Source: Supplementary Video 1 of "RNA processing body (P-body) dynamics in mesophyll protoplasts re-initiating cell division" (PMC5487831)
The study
P-bodies are cytoplasmic RNA-protein granules involved in mRNA decapping, degradation, storage and translational repression. The authors follow them in cultured tobacco mesophyll protoplasts that re-enter division and, separately, in leaf cells, where they also test the role of the cytoskeleton with inhibitors.

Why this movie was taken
It is part of the basic description of P-body behaviour in leaf cells; no inhibitor treatment is mentioned in its caption. Epidermal leaf cells of Nicotiana tabacum were transiently transformed to express YFP-VCSc (YFP fused to the C-terminal region of the decapping protein VARICOSE, 35S promoter), the P-body marker, shown in green. P-bodies appear as bright cytoplasmic dots. Single-panel confocal time-lapse, 40x water objective, 50 frames. No clock is printed and the frame interval is not given; the related figure covers 200 s of imaging, but it is not stated that this movie spans the same time. A white scale bar is at lower right; its length is not stated for the movie.

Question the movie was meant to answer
Do P-bodies in these cells change position over time, and if so, in what manner?

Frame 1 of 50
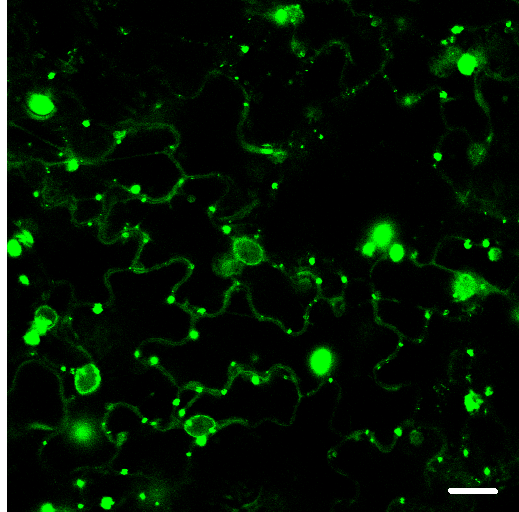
These are leaf epidermal pavement cells, jigsaw-shaped cells in which a large central vacuole presses the cytoplasm into a thin layer against the wall, linked in places by strands crossing the vacuole. VARICOSE is known as a scaffold that brings the decapping enzyme DCP2 together with its partners. Its YFP-tagged C-terminal region therefore marks P-bodies, where mRNAs can be decapped, degraded or held untranslated.

The marker is split between two pools. A dilute pool traces the wavy cortical cytoplasm and a few thin strands, leaving the vacuoles dark. A concentrated pool forms discrete dots of varied size, strung along that cytoplasm and often sitting at bends and junctions. Oval rims with dimmer interiors are probably nuclei wrapped in cytoplasm, some with bright bodies beside them. The largest saturated bodies are far bigger than the other dots; they may be oversized assemblies driven by 35S overexpression, or strongly labelled cell regions, so I would not count them as typical P-bodies.

One frame cannot show motion. In other plant cells, actin and myosin drive cytoplasmic streaming and carry many organelles, and P-bodies have been seen moving along actin. The question here is which dots stay put, which jiggle locally and which travel along the cytoplasm.

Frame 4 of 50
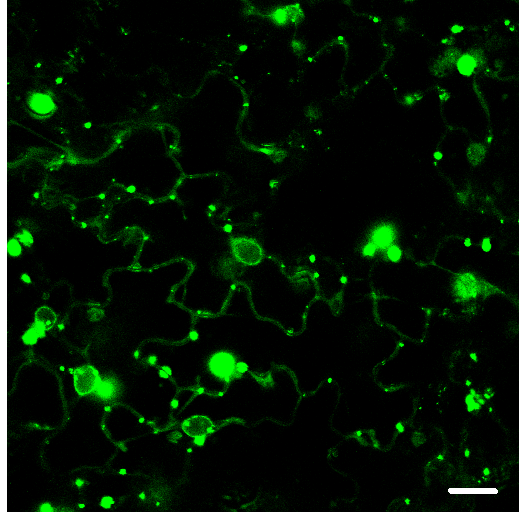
P-body-marker bodies in these leaf cells are already moving, but very unequally. The largest body on the lower cell border travels along the wavy cortical cytoplasm in one direction, covering about two scale-bar lengths in three frame intervals. That makes it a discrete mobile body, not a fixed, strongly labelled cell region as I had allowed, though it is still atypically large. A second, blurred body barely moves at first, then speeds up to sit beside a nucleus.

Meanwhile the nuclei, the cell outlines and many dots hold position, such as the dot just below a three-way border junction, so tissue drift cannot explain the travel. Other dots jiggle or vanish from bends; those may have travelled or left the focal plane, so loss of a dot does not show that a P-body dissolved.

Directed travel beside stationary neighbours suits local actin–myosin transport or streaming better than free diffusion, but this movie alone cannot separate those two.

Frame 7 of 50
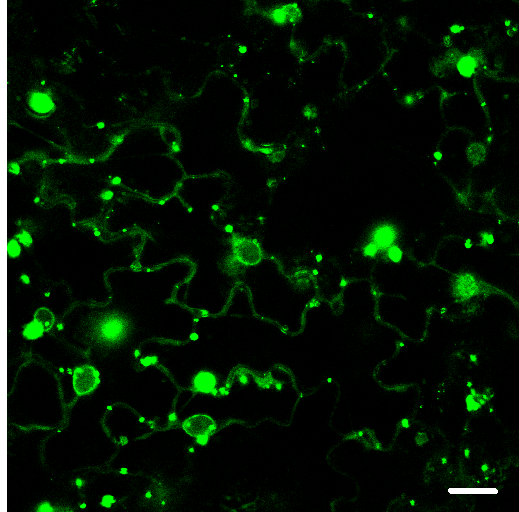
P-body-marker bodies in these leaf cells move in stop-and-go fashion, each with its own timing. The blurred body that had reached a nucleus does not dock there. It moves steadily away for two intervals, then slows, covering just over one scale-bar length in all, while the nucleus stays put. It crosses the cell face away from any in-focus border, so it probably rides in cytoplasm above or below this plane.

The largest body continues the other way along its border but now slows, covering only about half a scale bar. Nearby, two smaller bodies on the same cytoplasmic track close in until they touch; fusion cannot be told from overlap here. The dot below the three-way junction still holds its place.

Such neighbouring differences argue against one uniform flow through all cells. They would fit intermittent actin–myosin transport or streaming in local lanes, with pauses perhaps from detachment or tethering, but neither is shown here.

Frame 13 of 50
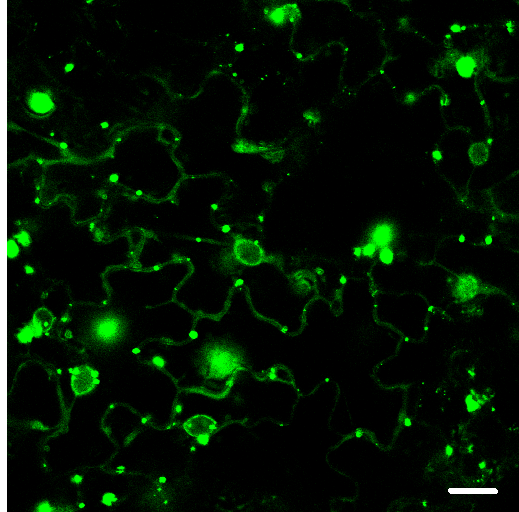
The largest marker body stops following its border and seems to move in depth through the cell's cytoplasm. It broadens, loses its sharp edge and shifts about half a scale bar onto the cell face, uncovering a dark line, probably the wall between two cytoplasmic layers. Defocus explains the widening glow more simply than disassembly, though dispersal is not excluded. Bright material across that line thins to an ordinary layer; whether it was the neighbour's cytoplasm or glow is unclear.

Smaller bodies redistribute too. The touching pair becomes one rounder body, consistent with fusion but also with tight overlap. One body appears at a bend that was empty, dots gather on the rim of a nucleus, and another appears on a thin strand leading to a different nucleus, probably cytoplasm crossing the vacuole. The dot below the three-way junction still stays put, so long-lasting tethering is plausible there while transport continues around it.

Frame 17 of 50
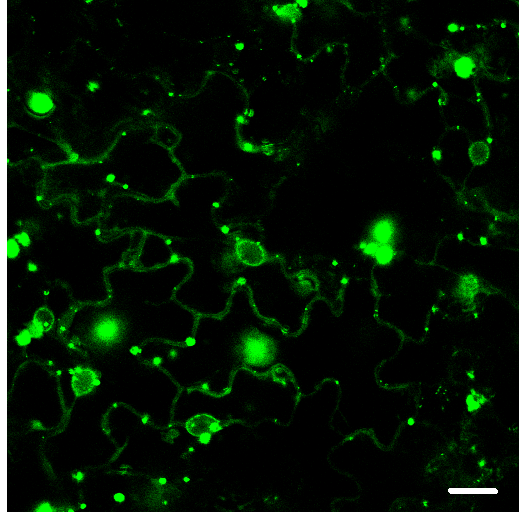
The large marker body resumes travel, crossing the cell face above the lower border for about three-quarters of a scale bar, fastest between frames 15 and 16. It stays bright and ends more compact, so the earlier broadening was probably a change of depth rather than disassembly. The other blurred body, which previously ran past a nucleus, now stays parked, so mobile and paused states alternate, as intermittent actin–myosin transport or local streaming could produce.

The rounder body on the border beside the large one separates within one interval into a bright dot that stays and a dimmer one just off the border. If this was the earlier touching pair, overlap or docking now fits better than fusion. A dot on the strand leading to a nucleus seems to slip away from it, then stall, while several rim dots remain on another nucleus. Even the dot below the three-way junction creeps slightly along its border, so any tether there is loose.

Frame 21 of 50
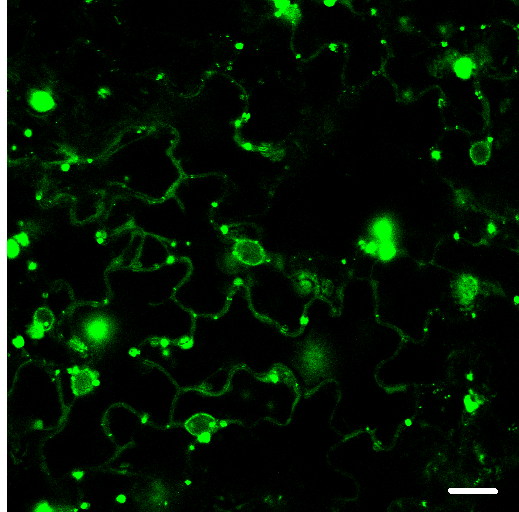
Transport in these leaf cells continues with no shared speed or direction, so each body seems to answer to its own strand or lane of cytoplasm. The large marker body keeps going past the lower border for just over one scale bar, and each of its four steps is longer than the one before. It dims and spreads late, while it is still gaining speed, which again suggests a drop out of focus, though partial dispersal cannot be excluded. The other blurred body was not fully parked: it creeps the opposite way.

A smaller body in the upper-left cell moves slowly for three intervals, then covers more ground in the last than in any before, as if engaging a faster lane. Two dots draw together, and the one on a border leaves it; both seem to shift toward the opposite border. Beside them, the dot below the three-way junction stays put but broadens and looks split by a dark line. The large body looked similar where it met the dark line at its border, so a body lying partly behind a wall is at least as likely as a cluster.

A cytoplasmic loop in the upper-left cell also disappears, so the tracks themselves reshape, probably as strands move.

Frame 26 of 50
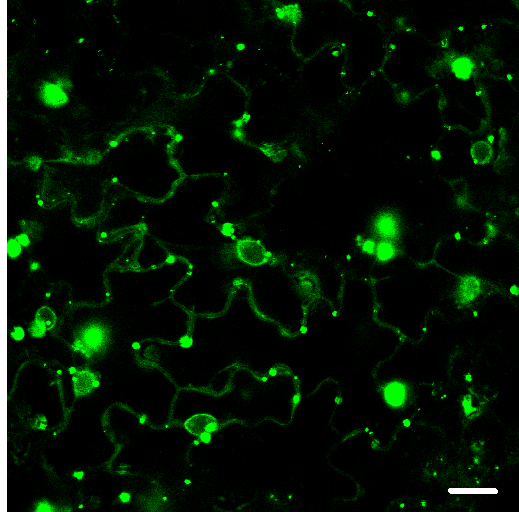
The leaf cells keep carrying P-body-marker bodies long distances, then letting them stop. The large body crosses the rest of the cell face, travelling nearly two scale-bar lengths. Its first two steps are longest, then it slows and is almost still by frame 26, beside the thin cytoplasm of the next border. It brightens and regains a compact outline by frame 23, so its earlier dimming was mostly a change of depth, not dispersal. Slowing at the cell edge suggests that it left a fast lane or met crowded or tethering cortex.

Along the lower cell's border, a bright cluster resolves into separate dots. Another dot appears farther along in frame 23 and then stays, perhaps released from that cluster. The dot below the three-way junction keeps its place and becomes compact again by frame 26 as the dark line across it fades. A neighbour on the same border moves off, is split by a similar dark line in frame 24 and leaves only haze in frame 25. Both fit bodies changing depth beside a wall better than fission or sudden disassembly. The nuclei hold position, so transport remains local, though actin–myosin carriage and streaming are still indistinguishable.

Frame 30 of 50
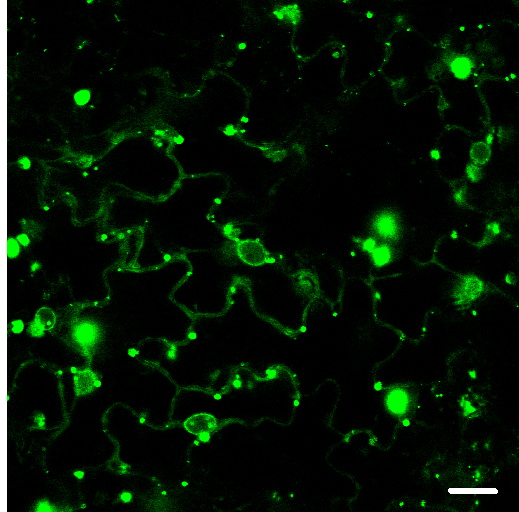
Transport in these leaf cells is both scattering P-body-marker bodies and gathering them, depending on the local track. Along one border, a dot moves more than half a scale bar toward a bend where several smaller dots collect. By the last frame it can no longer be separated from that group, so merging or a shared stop are both possible. Across the same cell, another dot leaves its border and crosses the cell face toward this one, with a second dot appearing beside it. A strand too thin to resolve probably carries them.

A larger blurred body above drifts steadily for just over half a scale bar and becomes compact and sharp, as expected if it is coming into focus; condensation is less likely. The large body that crossed its cell stays almost parked at the border.

At the lower oval nucleus, a bright body overlies the rim in frame 26. In frame 27 what is probably the same body sits off the nucleus, about a quarter scale bar away on the cytoplasm leading from it, and by frame 28 it is gone. It therefore seems to have departed along the cytoplasm, while its neighbour on the rim stays, so attachment there differs between bodies.

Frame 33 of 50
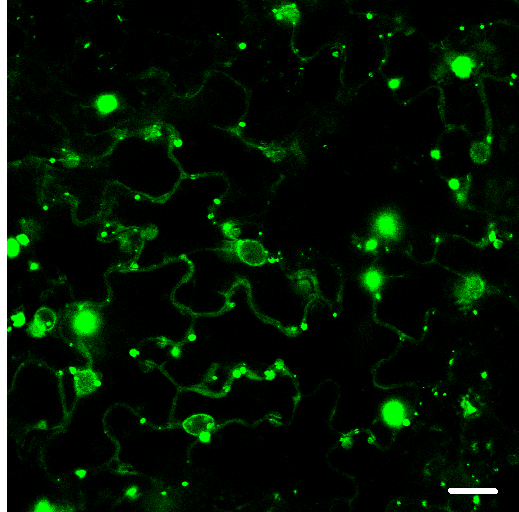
Marker bodies in these leaf cells begin new runs at different moments, so release from pausing seems to be decided locally. One of three clustered large bodies is nearly still until frame 31, then moves about half a scale bar to a neighbouring border; the other two stay. Just outside the upper border of the upper-left cell, another large body speeds up, with its longest step last. A body beside a nucleus travels away and sharpens while the nucleus stays, so contact with nuclei can be temporary.

A smaller body leaves a border, crosses the cell face for over half a scale bar in two intervals, then dims almost in place, probably from a depth change. Along the lower cell, a body rounds the end of the cell and heads toward the nucleus. Its outline becomes banded, but dots that stay still at bends can look banded too, so this shows neither fission nor fast motion. At the bends, dots regroup but several remain resolvable, which favours shared stopping over wholesale fusion. Intermittent actin–myosin engagement or local streaming would fit, but neither is tested here.

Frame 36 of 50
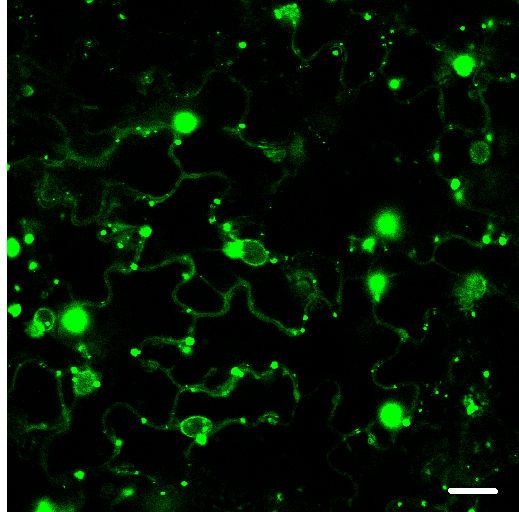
Transport just outside the upper-left leaf cell shifts into a faster phase. The large marker body that was already speeding up lengthens its step in every interval and covers about one and a half scale bars along the outer side of that cell's border, ending at its corner. It stays outside the outline throughout, so it probably belongs to the adjoining cell. A smaller dot on the border barely moves as it arrives. Acceleration beside a stationary neighbour suggests entry into a faster local lane or stronger actin–myosin coupling, rather than free diffusion.

Two other bodies brighten almost in place over successive frames, one against a nucleus and one at the end of a short strand. Vertical travel into focus is the simpler explanation, though local P-body assembly cannot be excluded.

The routes change too. By frame 36 a thin strand carrying a tiny dot links two bends of cytoplasm, and a hazy patch on the upper border resolves into a row of dots. Cytoplasm was probably remodelled or moved in depth. Another large body creeps only about a quarter of a scale bar, so speeds remain local.

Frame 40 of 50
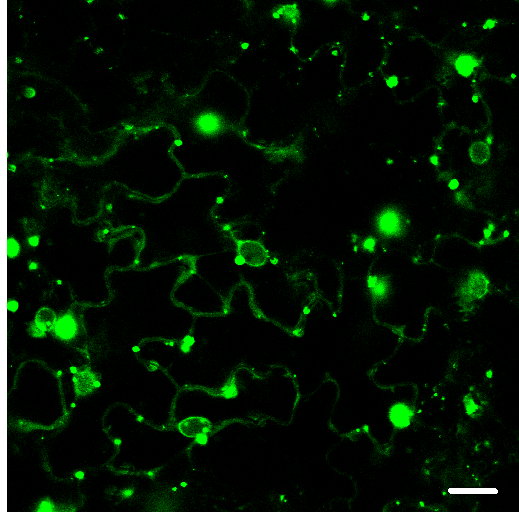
The leaf cells hand bodies from fast runs back into parking. The large body that had been accelerating makes one more step of about half a scale bar, all before frame 37, then only jitters while slowly dimming. It rests in the gap between the corner of the upper-left cell and the next stretch of cytoplasm, still on the outer side of that cell's border. It therefore most likely belongs to the adjoining cell, and nothing suggests that it crossed a wall. The dot on that border stays put throughout.

Contact with nuclei also shifts. One large body drifts about a quarter scale bar until it touches a nucleus. The blurred body on another nucleus becomes compact in frame 39 and slides around its rim, exposing the envelope, so a change of depth is likelier than loss of material.

Small dots gather at one bend by frames 38–39, then mostly leave by frame 40, supporting transient queuing over fusion. On the lower cell's border, marker instead builds up into one bright patch by frame 40. On a nearby lobe, a bright body vanishes between frames 38 and 39 while the cytoplasm remains; rapid exit from the plane is likelier than sudden disassembly.

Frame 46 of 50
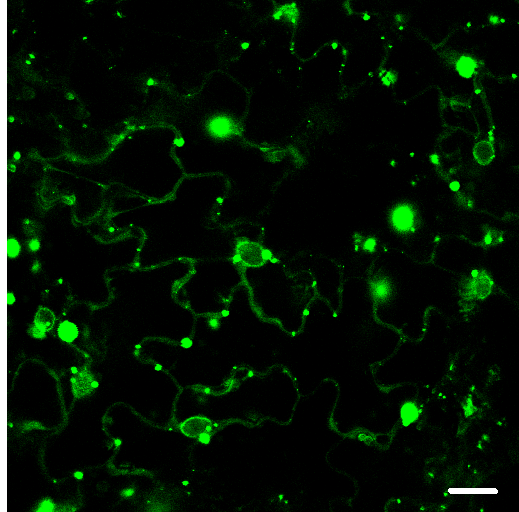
The leaf cells now pass P-body-marker bodies around a nucleus without holding them at one site. The large body on the central nucleus leaves the lower-left rim, crosses the nuclear face by frame 42 and reaches the opposite rim, where it slows. The nucleus barely moves, so contact seems to be sliding or loose, carried by perinuclear cytoplasm. A second body appears beside the vacated rim in frame 42 and sharpens, probably after arriving from another depth. A cytoplasmic strand then links this nucleus to the bend below, so routes are being rebuilt too.

Elsewhere groups come apart. In the lower cell, a bright patch resolves into dots, some leaving in opposite directions along the border. From a two-lobed body nearby, one part runs off for over half a scale bar after frame 44 while the other stays. Both favour clustering over stable fusion, and opposite departures argue against one uniform stream, though local actin–myosin lanes remain inferred.

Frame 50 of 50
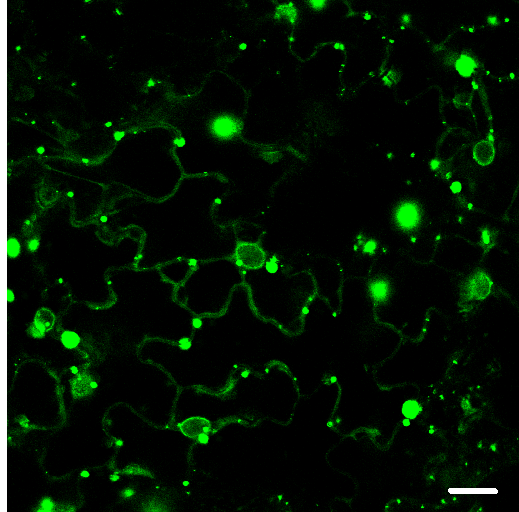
The leaf cells keep trading bodies between moving and paused states to the end of the movie. The large marker body that had slid around the central nucleus now leaves it, creeping over about a quarter scale bar until a gap opens, while the nucleus holds position. A small dot also separates from the opposite rim and stalls on the strand below, so perinuclear cytoplasm acts as a stop along the route, not a fixed anchor.

The blurred part that ran off the two-lobed body probably settles on the border below as a sharp body in frame 47, though a smaller dot already on that border cannot be ruled out as its source. It makes its longest step to a three-way junction by frame 48, turns just into the branch there and is almost at rest by frame 50. Another body climbs a border in the lower-right cell and slows at a bend. The tracks change as well: a side branch starts to grow out near one bend in frame 48, bridges two stretches of cytoplasm by frame 49 and persists.

Overall, P-body-marker bodies do change position, by intermittent, locally directed runs between pauses. Actin–myosin carriage and streaming both remain possible; separating them needs the inhibitors.

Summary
Epidermal cells hold VARICOSE-marked bodies in a thin cytoplasmic layer around large vacuoles, crossed by changing strands. Times are frame numbers because the interval is unknown. From frame 1, bodies moved unequally while nuclei and cell outlines stayed nearly in place. The largest body, in the cell just above the lower cell, ran along their shared border (1–7), broadened (by 13), then travelled back past its starting region (13–26), lengthening its steps until about 22, and largely parked; its recovery by 23 fits a depth change better than disassembly. Another large body, just outside the upper-left cell, crept, accelerated over about 1.6 scale bars (33–36), then nearly stopped (37–40). Dots queued at bends and separated again (36–40, 40–46), so contact rarely showed fusion. A large body slid around the central nucleus (40–46), then left it (46–50), while a new cytoplasmic branch formed nearby (48–50). Cytoplasm thus acts as a changing network of lanes and stops. Actin–myosin carriage or streaming is the likely driver but is not tested here. In the study's actin-labelled companion movie marker dots lie along filaments, and plant P-bodies can bind myosin XI tails through DCP1 [PMC8153422].

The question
Yes, clearly: these bodies change position. The manner is answered partly. Movement is heterogeneous and stop-and-go: local jitter, long pauses, slow creep and fast directed runs, with different directions in neighbouring bodies. Frames 1–4, 13–26 and 33–36 show long runs; 26–30 and 37–40 show parking; 40–46 show sliding around a nucleus. Fixed nuclei and borders exclude whole-tissue drift. Speeds cannot be given without the interval and scale length, small dots are lost between frames or in depth, and the largest bodies may not be typical P-bodies. The movie cannot separate motor-driven carriage from passive streaming.

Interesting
1. The largest body reversed direction between frames 7 and 17. It may have switched between oppositely directed actin tracks or streaming lanes. Confidence: moderate, as depth changes complicate tracking. Test: fast z-stacks with an actin marker and an inert tracer, then latrunculin or myosin inhibition.

2. Nuclei retain some bodies but release others. Two dots are on the rim of the lower-left nucleus in frames 13, 26, 36 and 50, and one body stays by the lower oval nucleus throughout, while a second body there departs along the cytoplasm (26–28) and the central nucleus loses its large body. This could reflect tethering, exported mRNA or simply quiet cytoplasm. Confidence: high for occupancy, moderate for single-body identity, low for mechanism. Test: photoconversion, nuclear-envelope and mRNA markers.

3. Oversized bodies travel as discrete units. The largest is about half a scale bar across, some five times the typical dot. They may be overexpression-driven condensates or P-body clusters. Confidence: high for mobility, low for identity, since saturation and defocus inflate size. Test: native-promoter VARICOSE, DCP1/DCP2 co-labelling, FRAP and super-resolution.

